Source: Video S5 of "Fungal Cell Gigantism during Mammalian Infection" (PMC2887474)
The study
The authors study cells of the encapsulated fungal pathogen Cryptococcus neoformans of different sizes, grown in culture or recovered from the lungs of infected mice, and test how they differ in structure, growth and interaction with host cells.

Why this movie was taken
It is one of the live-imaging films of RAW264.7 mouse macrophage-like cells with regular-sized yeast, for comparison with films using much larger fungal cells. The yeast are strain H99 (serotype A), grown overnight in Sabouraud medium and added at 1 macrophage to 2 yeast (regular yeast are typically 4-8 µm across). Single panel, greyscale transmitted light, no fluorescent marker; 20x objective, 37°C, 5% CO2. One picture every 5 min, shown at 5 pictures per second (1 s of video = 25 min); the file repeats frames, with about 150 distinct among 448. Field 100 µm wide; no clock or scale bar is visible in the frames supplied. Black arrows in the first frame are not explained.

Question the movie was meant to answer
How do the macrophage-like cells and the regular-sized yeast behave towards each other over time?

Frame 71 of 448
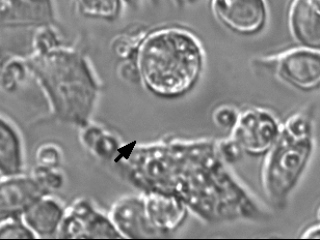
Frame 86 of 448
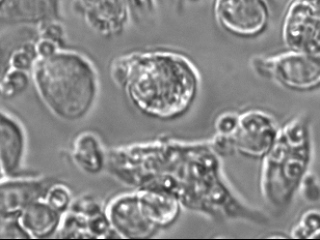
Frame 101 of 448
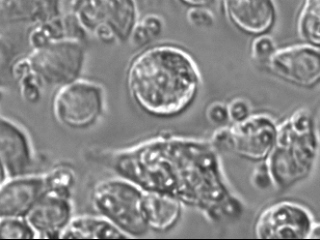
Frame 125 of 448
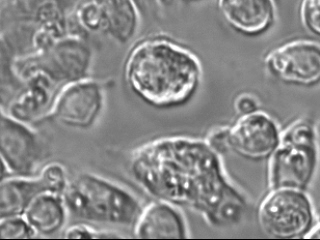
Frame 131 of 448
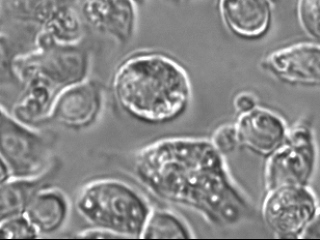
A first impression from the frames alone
A soft appendage shared by two macrophages for hours ends up merging with only one: possible slow cell-to-cell transfer or trogocytosis. Frames show a yeast-sized body at this corner from about frame 71. It changes from flat bridge to sphere to two lobes while touching both cells (frames 101-229). It stays on the spread cell when the small macrophage leaves (242), bulges outward (318-332), and its dividing line is gone by 369-374. Established: a walled yeast is rigid, so repeated flattening needs a membrane cover, focus change or budding to explain it. Inference: the body may be a lobe or yeast-containing membrane packet from the small macrophage that the spread cell kept and absorbed. Alternatives are the spread cell's own lobe or a slowly engulfed budding yeast. The authors' arrow at 318-332 suggests they also judged this site important, though the arrow is unexplained.

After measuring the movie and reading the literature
Yeast-sized body shared by two macrophages, one keeps it
In one film, a small body at a spot where fungal yeast had just arrived stays between two mouse macrophages for nearly five hours, remains on one of them when the other leaves, and then disappears into that cell's outline within about ten minutes; this looks like a slow version of the known uptake or passing of yeast between macrophages, but its contents and covering membrane were not tested.

When regular Cryptococcus yeasts meet macrophages, they are usually swallowed by one cell. Here a small body stays for hours between two cells before one of them takes it. The first reader saw a soft appendage of the macrophages and suggested material passing from the small cell to the spread one. That needs membrane labels, which this film lacks, and the only available check, finding a yeast inside the recipient afterwards, found none.

The sequence is real, but its beginning was misread. In successive five-minute pictures free yeasts arrive at 50-56, and by 59-62 one about 5 µm wide lies between the two macrophages, still with a dark rim and bright centre to about 77. Then the centre fades and the outline becomes flat, triangular, round and two-lobed while both cells touch it. Picture-to-picture similarity falls to a median 0.69 at 128-206, against 0.92 for a free yeast, so shape or focus changes more than for a bare yeast. At 215-230 the small macrophage is drawn to a point toward the body and then leaves. The body stays on the spread cell for about 3.6 hours, and its dividing line vanishes between 365 and 371, about ten minutes.

A second event in the same film, with the same recipient, helps. A yeast pair arrives at 20-23, is held by the upper-left macrophage and the spread cell, remains two discs to 71, hangs from the first macrophage by a dark point, becomes one oval and is gone into the spread cell between 86 and 89. In two of two events, then, yeast is seen arriving and the body ends in the spread cell; in none is its membrane known. Slow, contested engulfment of yeast is the best account of the right-hand body (about 55%). A packet of the small macrophage's membrane remains possible (about 20%). My template scores the late body low, but it also misses the obvious yeast at 62-77, and matching the two bodies was too weak to link them.

Contact sheets of S6 and the giant-cell films showed no repeat; S7 as supplied matched S6.

The paper says yeast transfer between macrophages is shown in Videos S5-S7, without describing this body or its arrow. Transfer with a final step under ten minutes was published in 2007, as was a yeast ringed by actin of two macrophages. What remains is the long shared and surface-held stage, in one film: a modest new case of a known behaviour.

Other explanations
1. Membrane-wrapped packet from the small macrophage, with or without yeast, absorbed by the spread cell (trogocytosis-like), about 20%. For: shape changes at 80-206, apparent continuity with the small cell, pointed pull at 215-230, granular sphere with mobile side lobe afterwards. Against: a yeast stood at the spot first; a pointed contact also fits adhesion; no membrane label.
2. The spread cell's own lobe or cup around a yeast, later retracted, about 13%. For: always seated on that cell, ends under its outline. Against: a bright boundary separates it for hours, and yeast came from outside.
3. Unlinked objects in turn: the first yeast entered the small macrophage at about 80-95 and the later body is a bleb, debris or another yeast, about 10%. For: yeast contrast fades at 80-122. Against: something occupies the site in every distinct picture.
4. Pure focus or display artefact, about 2%. The small cell's departure and the loss of the dividing line are visible; focus may contribute to the fading at 80-206.

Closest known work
Nearest: PMC1976318 (opened): direct lateral transfer of cryptococci between macrophages. In its example the recipient contacts the yeast-containing compartment 85 min into filming, fusion starts at about 160 min and transfer takes seven minutes; transfer always completes within ten minutes of fusion. Same: long contact, then a fast last step. Differs: yeast inside a donor at the start, and no hours on the recipient's surface.
PMC1988836 (opened): spread in about 2% of infected macrophages, with confocal images of yeast ringed by actin of both cells. Same: yeast shared by two macrophages. Differs: no slow external stage in the passages read.
PMC2670303 (opened): the same spread in human monocytes, 2 of 27 infected cells.
PMC9302974 (opened): dragotcytosis as sequential exocytosis and phagocytosis; donor internalisation is not shown here.
PMC6935858 (opened): review of dragotcytosis; the original 2019 paper was not opened.
PMC4786427 (opened): bacteria passed with membrane and cytosol by trogocytosis, with direct transfer evidence.
PMC12043706 (opened): merocytophagy of cytosol and bacteria between macrophages.
Left as new: only the hours-long shared and surface-held stage before uptake, in one film.

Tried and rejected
Automatic outlines failed in several stretches; shape is used only for 209-275. The yeast template missed a visibly yeast-like body at 62-77, so its low late scores are reported but not decisive. The change test could not separate yeast from cytoplasm (0.92 against 0.87). Matching the late right-hand body to the left-hand one gave 0.50-0.72 overall; frame 365 gave 0.50-0.62 against a cytoplasm control of 0.36-0.57, with approximate centres: too weak, so likeness is a visual judgement. The search for a new yeast in the recipient after uptake found none. S7 was rejected as independent because it matched S6.

